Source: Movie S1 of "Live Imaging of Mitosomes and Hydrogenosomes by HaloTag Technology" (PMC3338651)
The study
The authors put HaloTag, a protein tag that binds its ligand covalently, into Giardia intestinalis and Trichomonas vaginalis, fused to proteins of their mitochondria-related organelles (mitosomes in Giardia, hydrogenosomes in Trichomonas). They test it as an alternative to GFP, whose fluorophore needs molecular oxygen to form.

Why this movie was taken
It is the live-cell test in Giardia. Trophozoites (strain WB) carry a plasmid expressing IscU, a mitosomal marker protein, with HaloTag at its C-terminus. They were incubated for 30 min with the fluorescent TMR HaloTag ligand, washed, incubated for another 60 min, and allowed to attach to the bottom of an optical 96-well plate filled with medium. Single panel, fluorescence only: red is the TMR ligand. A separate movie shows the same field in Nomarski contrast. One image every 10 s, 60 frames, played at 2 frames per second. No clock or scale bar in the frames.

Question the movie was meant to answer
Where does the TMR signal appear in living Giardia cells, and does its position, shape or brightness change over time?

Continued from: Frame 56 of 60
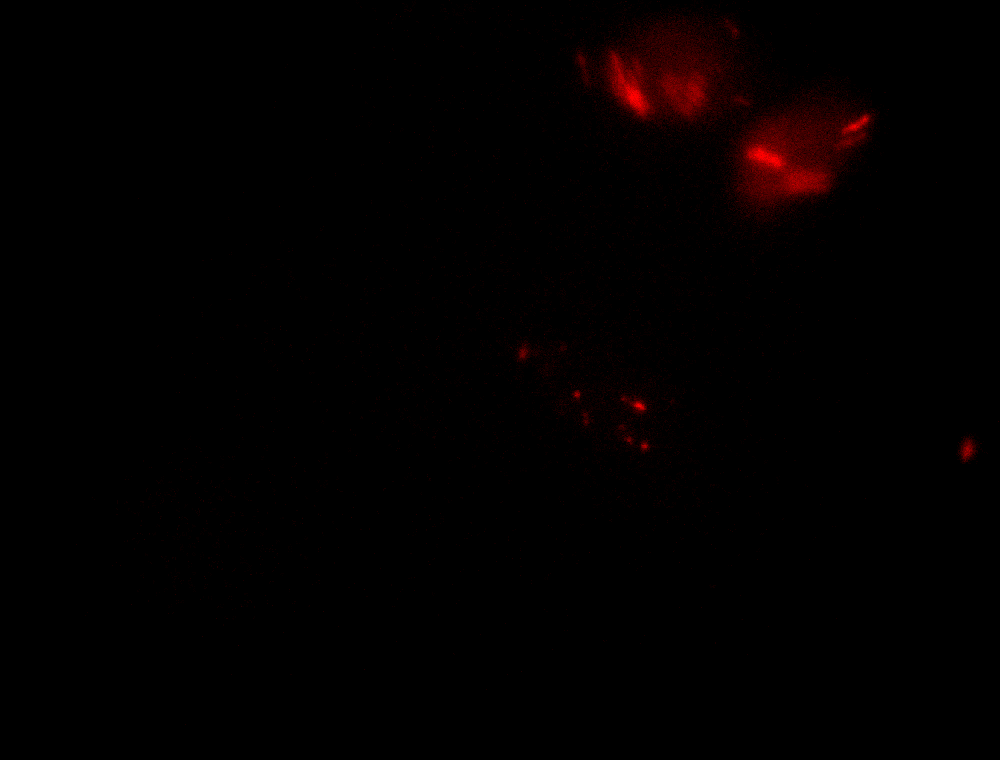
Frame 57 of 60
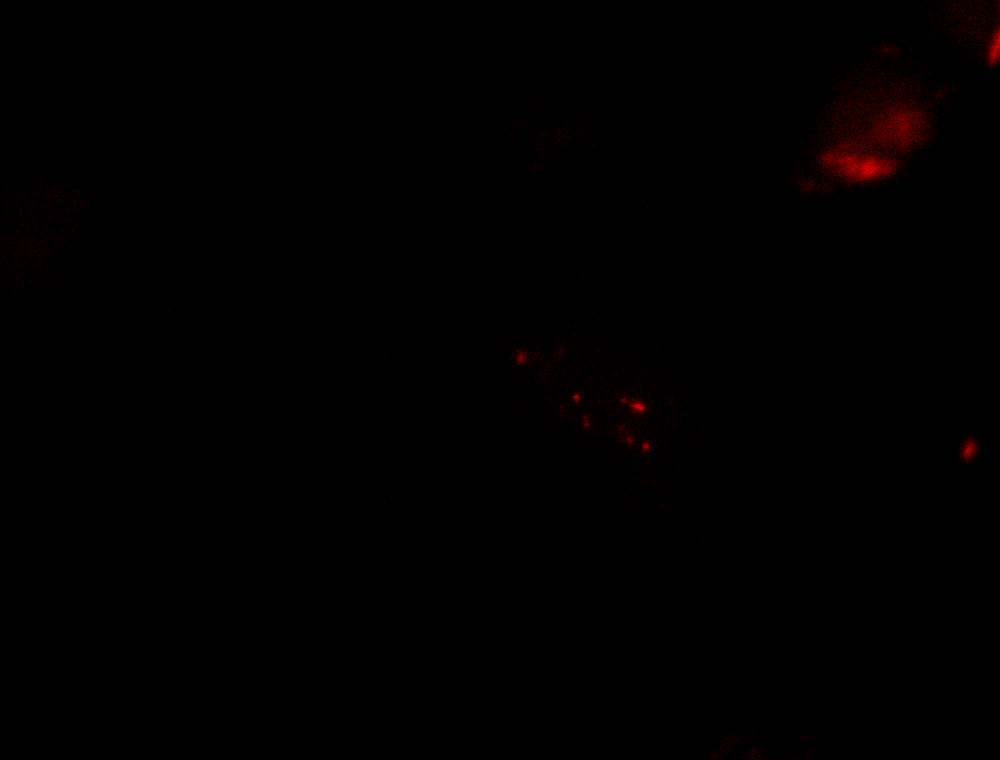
The two strongly labelled trophozoites move off together, probably swimming. One travels more than a cell length and turns roughly 45° within 10 s, yet its bright elongated body, its dimmer rounded body and about three small peripheral foci fit the same turn. The large bodies therefore seem as fixed relative to the cell as the mitosomes are, and the haze still moves with the cell. Blurring prevents telling clustered mitosomes, aggregates and vacuoles apart.

The second cell, now mostly outside the field, moves a similar distance. That fits a physical link, but the companion Nomarski movie catches the pair between these two images as two complete, teardrop-shaped cells lying close together on clearly different axes, with no bridge visible. This makes swimming side by side more likely than daughters still joined.

The middle cell keeps its grip as the pair moves off, pivoting only about 2-3° around the elongated focus, its labelled IscU undimmed. The lone far-edge focus has almost stopped, so its cell has probably paused.

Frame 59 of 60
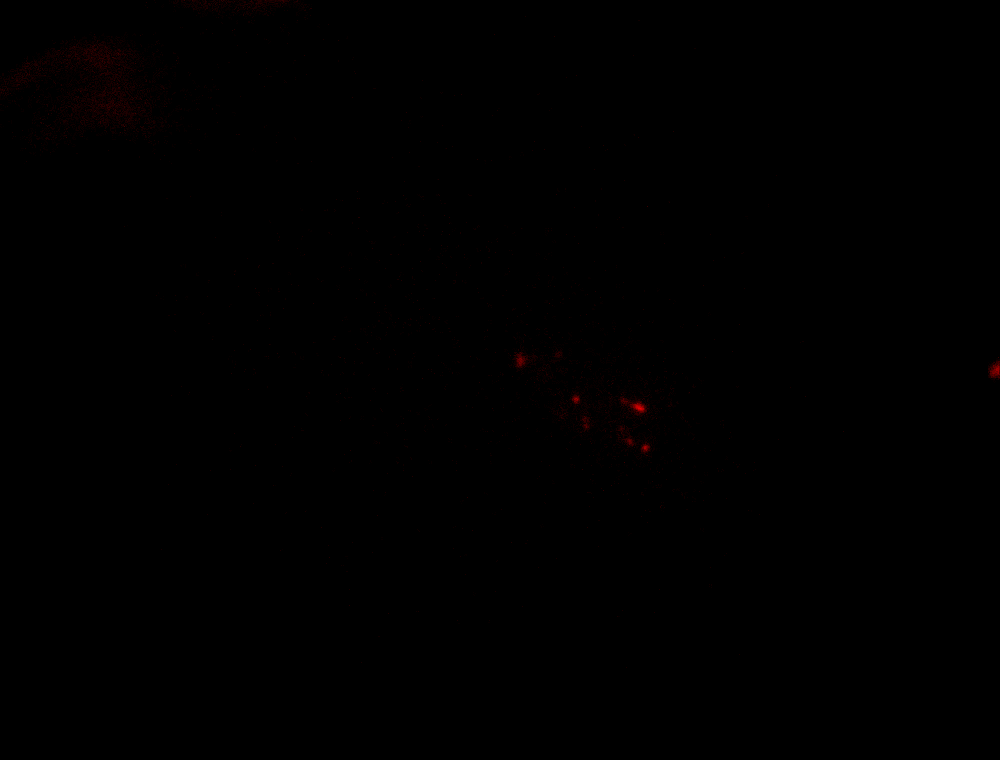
The middle trophozoite keeps its grip through this quiet 20 s. It rocks by only a degree or two around the elongated focus, first one way and then back, and its mitosomes move with it. Every main focus of labelled IscU is still present, with spacing and brightness essentially unchanged, so the organelles show no sign of separate travel, splitting or merging.

A strongly labelled cell, probably one of the pair, is still at the upper edge after 10 s, its haze again surrounding large bodies and a narrow bright chain, and is gone 10 s later. Its companion is not visible, so the suspected link between them cannot be tested. A faint, curved glow then appears across the field, probably an out-of-focus swimmer; it could be one of the pair, but is too blurred to match.

The far-edge focus jumps toward the field edge within 10 s, then barely moves. If it is the same focus, its cell's pause was brief, and the cell moves in bursts.

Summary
Giardia trophozoites import IscU into mitosomes, where it scaffolds iron-sulfur cluster assembly. Here IscU-Halo labels about ten foci in the middle cell, and that pattern lasts the whole movie. The cell alternates grip, probably by the ventral disc, with turns probably driven by flagella. It turns about 65° around 2:20-2:40, 55° by 3:30, 65° by 4:00, 20° by 4:30 and 40-45° by 7:00 and again by 8:20, with a reversal of about 45° by 7:20 and a smaller one of about 13° at 6:20-6:30. Its net rotation is one full turn, so at 9:40 it has its starting orientation and has shifted by about a fifth of its pattern length. Its mitosomes turn with it as one set. The outermost and elongated foci stay the same distance apart within about 2% (frames 1, 18, 26, 48, 59). Neighbours swim in and out, and those I could match also keep their patterns. Some trophozoites seen in the companion Nomarski movie have no detectable label. Two strongly labelled cells visit late, from about 8:40.

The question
The TMR signal appears mainly in small, separate foci, as expected for mitosomes, over little haze in most labelled cells (frames 1, 18, 26, 48). In the middle cell their positions relative to one another, and their shapes, hardly change over nearly 10 minutes; compare frames 1 and 59. Blurring and streaks follow cell movement or focus. I saw no clear splitting or merging. The foci's summed brightness falls by about 12-15%, most simply modest bleaching, though a slight focus change could add to it. The movie clearly answers the question of stability for this one cell. It answers location only partly: Nomarski outlines put the brightest focus between the two nuclei, where central mitosomes sit in other work [PMC5377515], and another at the posterior tip, but there is no second mitosomal marker, and some cells show haze and large bodies. Several hazy or C-shaped signals coincide with drifting refractile particles and are not mitosomes. Movement along the viewing axis remains untested.

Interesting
1. Mitosomes hold their arrangement through turning and swimming, so something probably anchors them. I am confident of the rigidity but not of the anchor here. Other work found mitosomes immobile for over 30 minutes [PMC5142787], and central ones tied by a microtubular fibre to the axonemes of the caudal flagella, with peripheral ones mostly beside endoplasmic reticulum [PMC8422661]. Tracking both groups after microtubule or reticulum disruption would test whether they use different anchors.

2. The middle cell pivots near its elongated focus, between the nuclei, in bursts that mostly share one direction and add up to 360°. The ventral disc underlies this front half, and in other work the tail does not touch the surface during attachment [PMC3150270], so off-centre partial grip plus biased flagellar beating is a reasonable guess. Some turns coincide with neighbours touching it, including unlabelled ones, but other contacts cause no turn, and some other cells turn the opposite way. Imaging labelled disc and flagella at high speed in many cells, with fluid flow controlled, would separate cell-driven turns from collisions and currents.

3. The two strongly labelled cells combine cell-filling haze with large bodies. Excess IscU-Halo might outrun import and aggregate, but vacuolar dye or clustered mitosomes are equally possible. Co-staining for a mitosomal membrane protein and vacuoles, plus ligand-treated cells lacking HaloTag, would distinguish these. Nomarski shows the pair as two complete cells on different axes, so they are probably not joined daughters.

